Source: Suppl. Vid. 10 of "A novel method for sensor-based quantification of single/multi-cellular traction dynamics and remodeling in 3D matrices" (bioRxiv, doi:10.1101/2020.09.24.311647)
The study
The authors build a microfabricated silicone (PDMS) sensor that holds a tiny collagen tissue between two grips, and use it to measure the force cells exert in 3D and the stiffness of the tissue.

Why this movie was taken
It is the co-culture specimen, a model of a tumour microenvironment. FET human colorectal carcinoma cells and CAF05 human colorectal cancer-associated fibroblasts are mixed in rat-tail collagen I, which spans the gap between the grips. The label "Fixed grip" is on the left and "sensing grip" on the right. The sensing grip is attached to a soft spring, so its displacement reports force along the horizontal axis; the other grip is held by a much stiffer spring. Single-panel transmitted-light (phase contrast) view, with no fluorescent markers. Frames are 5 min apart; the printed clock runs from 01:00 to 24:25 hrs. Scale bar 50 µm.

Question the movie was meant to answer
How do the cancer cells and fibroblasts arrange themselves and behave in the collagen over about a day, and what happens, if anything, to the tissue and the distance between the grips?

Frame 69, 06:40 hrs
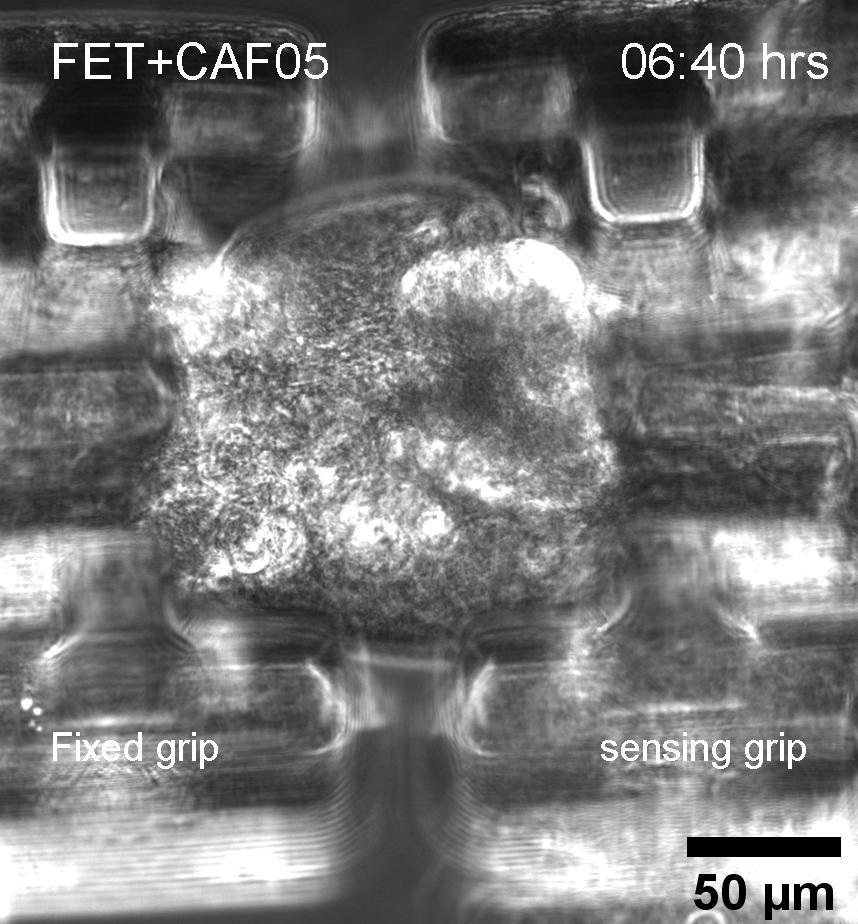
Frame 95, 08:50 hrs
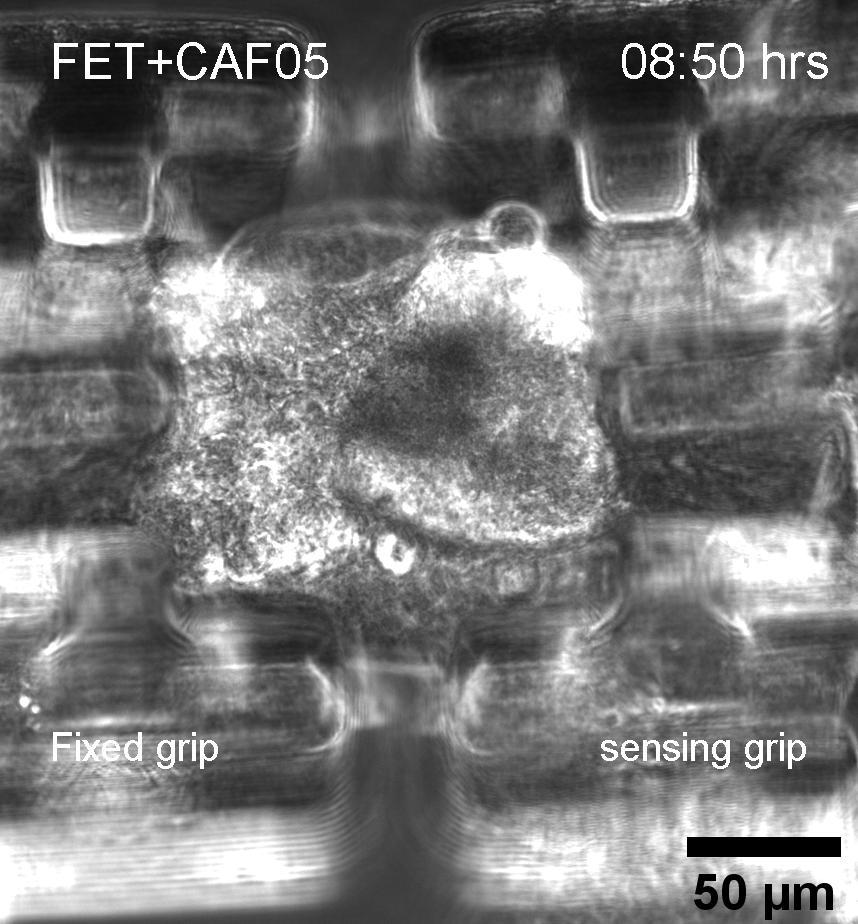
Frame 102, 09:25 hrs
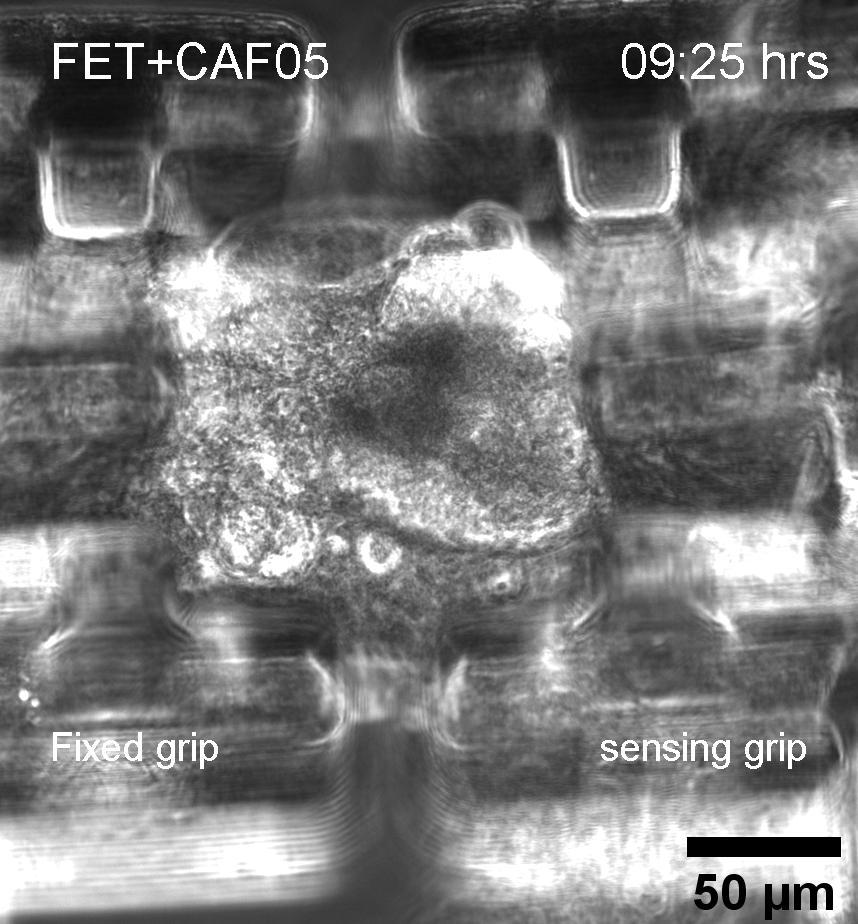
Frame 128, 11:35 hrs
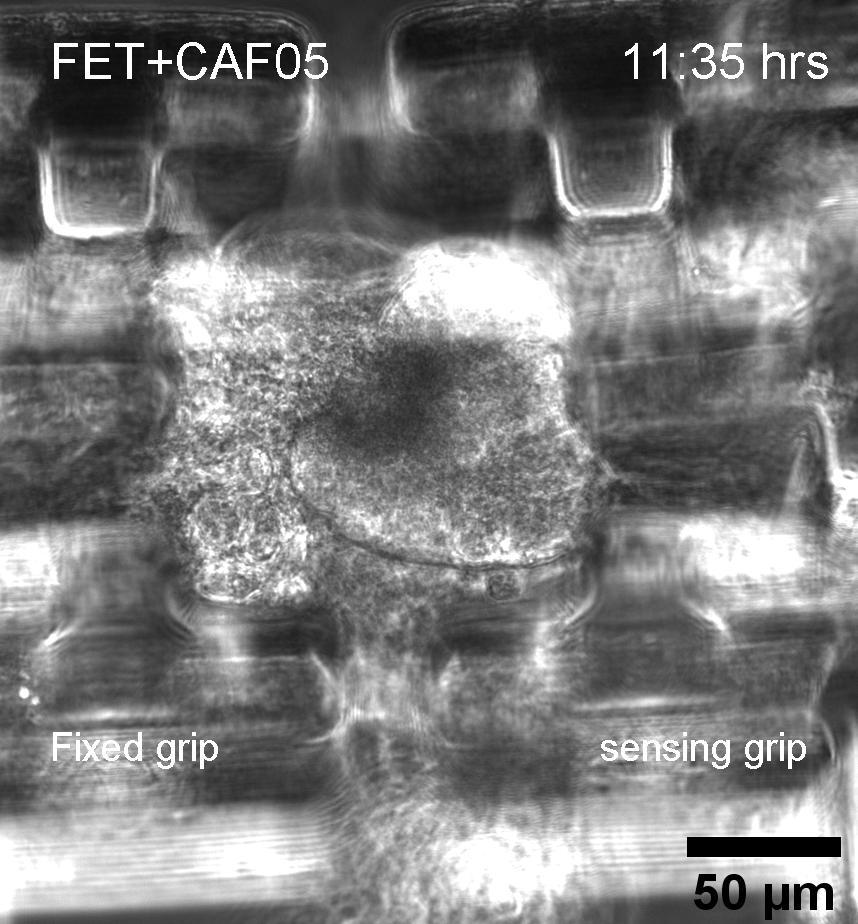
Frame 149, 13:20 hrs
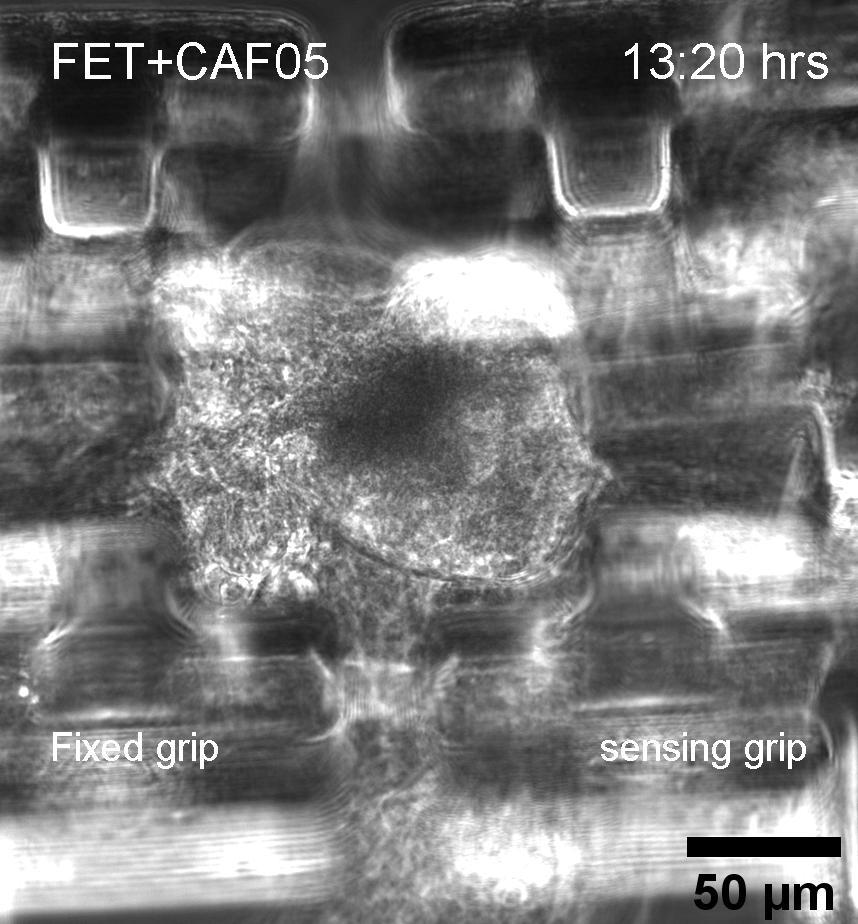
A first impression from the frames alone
Abrupt contraction surge after hours of slowing. Seen: after shortening had slowed since the start, the sensing grip draws in about 5-6 µm within 35 min of 08:50 and 7-8 µm by about 10:00. Nearly half of the first 35 min's gain comes in 10 min, and then the pace decays. The fixed grip, focus and brightness stay steady. Established: a yielding restraint under constant pull gives a fast onset with a decaying tail, and so can a synchronised rise in actomyosin pull. Inference: the tissue stores tension and releases it in an avalanche-like step, or its cells become mechanically coupled once the dense mass is continuous (its sharp outline completes at about the same time). A smooth approach to balance does not predict this.

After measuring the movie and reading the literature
A sudden pull in a cancer–fibroblast tissue
After hours of slow shortening, one tiny collagen tissue holding cancer cells and fibroblasts suddenly drew its soft grip in by about 8 micrometres in 70 minutes; the authors already plot this jump as force, and its cause has not been tested.

What cannot be tested comes first: no drug, myosin reporter or event log covers this specimen, so the cause is inferred, and the surge is one event in one co-culture tissue.

The surge itself is real. Tracking both grips in every frame shows the gap closing at 0.6-0.8 µm/h over 5-8 h, then by 2.6 µm in 10 min from 08:50, 5.6 µm in 35 min and 7.7 µm by 10:00, with a decaying tail. Per-frame scatter is 0.06 µm; brightness and focus do not change at onset. The first reader's numbers stand. My total for the hours before is too uncertain to use.

It is not new. Fig. 7C plots it as about 32 to 54 nN, with three smaller later steps, and the text says the tissue 'occasionally generate traction at high rates'. No cause is given.

Where did the tissue shorten? Patch matching, checked on warped frames, places 74-88% of the first 10 min's shortening in the 40% of the gap next to the fixed grip; the dense mass moves almost as a block with the sensing grip. This weighs against the mass being the motor once continuous. That same region had been shortening at a rising pace for two hours (0.3 to 0.9 µm per 10 min) while the grip hardly moved. The pattern does not generalise: of the four steps before 20.7 h, one is strongly on this side, one moderately (17:25), one even (13:20) and one on the opposite side (15:40). The patches may also follow migrating cells rather than collagen.

Does it recur elsewhere? In 1 of 3 other movies tracked: a single CAF05, about 3.5 µm in 35 min, plotted in Fig. 4B. A549 shows nothing comparable and FET alone was inconclusive. One cell-free gel stays within ±1 nN for 10 h. So a surge on this kind of sensor can occur without tumour cells or a continuous mass, in the one case seen; the two may differ in cause.

I favour an intermittent rise in cell pull read out through creeping tissue (about 45%). Release of a partly held grip (25%) fits the still grip before onset and the even 13:20 step, but only 0.4 µm recoils. Yielding near the fixed grip (15%) and an unlogged external trigger (8%) remain open; a similar surge follows an evident disturbance at 22:05. The first reader's stored-tension avalanche is untested, and coupling through the dense mass is disfavoured.

Nearest published result: the source preprint itself. Intermittent collective pulling in collagen is also known (PMC4499882). What is left is a strain map of one event.

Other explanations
1. Release of something holding the sensing grip, such as residual gelatin or stiction (about 25%; untested). For: tissue left of the mass shortened 0.3, 0.5, 0.7, 0.9 µm per 10 min before onset while the grip moved only 0.1-0.2, then the grip followed abruptly. Gelatin is used and washed out beforehand; that some remained is a guess. The 13:20 step, nearly even across the tissue and mostly in one 5-min frame, is what a passive release would also give. Against: only about 0.4 µm of the stretch implied on the right recoils, and the pull lasts an hour. Grip jitter 0.043 µm before, 0.061 after: undecided.
2. Yielding in the collagen or at the fixed grip (about 15%). For: localisation there, decaying tail. Against: no tear visible; breaking a load-bearing link in series should lower grip force (inference).
3. External event such as medium or temperature (about 8%). For: a similar surge follows the 22:05 disturbance. Against: nothing in brightness or focus at 08:50.
4. The dense mass contracting as a unit once continuous (about 5%). For: its outline sharpens at about this time. Against: it shows little shortening in the first 10 min; one lone CAF also surges.
5. An out-of-focus sheet bridging the lower grips (about 2%): it fills that gap mainly after 10:00.

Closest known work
Nearest: the source preprint (opened, Results in full): the same event, plotted and mentioned, cause not given. Left as new: only where in the tissue the shortening lies, in one specimen.
PMC4499882 (opened, passages): cell cohorts in collagen pull unevenly and often release their grip; same intermittent collective force, but bead displacements during invasion, no whole-tissue step.
PMC5635002 (opened, passages): collagen cross-links slide above a force threshold; supports yielding as possible, no tissue-scale step in the passages read.
PMC6702460 (opened, passages): fibroblast contraction of collagen microgels; no such step in the passages read.
PMC7192581 and PMC5037370: search summaries only.
A journal version of the preprint was not found.

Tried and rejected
Drift, focus and brightness as cause: none at onset. Fixed-grip reaction as a test of released restraint: 0.2-0.3 µm toward the tissue then back, within stage drift, undecided. Grip jitter as a test of a stuck grip: undecided. Dense optical flow over 2 h: unreliable, dropped. Single coarse windows gave outliers, replaced by medians with a forward-backward check; some later-step windows have few accepted patches (2-7 of 15). FET-alone tracking is too poor to count as absence. Controls use smooth artificial warps with added noise, so they do not test cell migration inside the tissue.

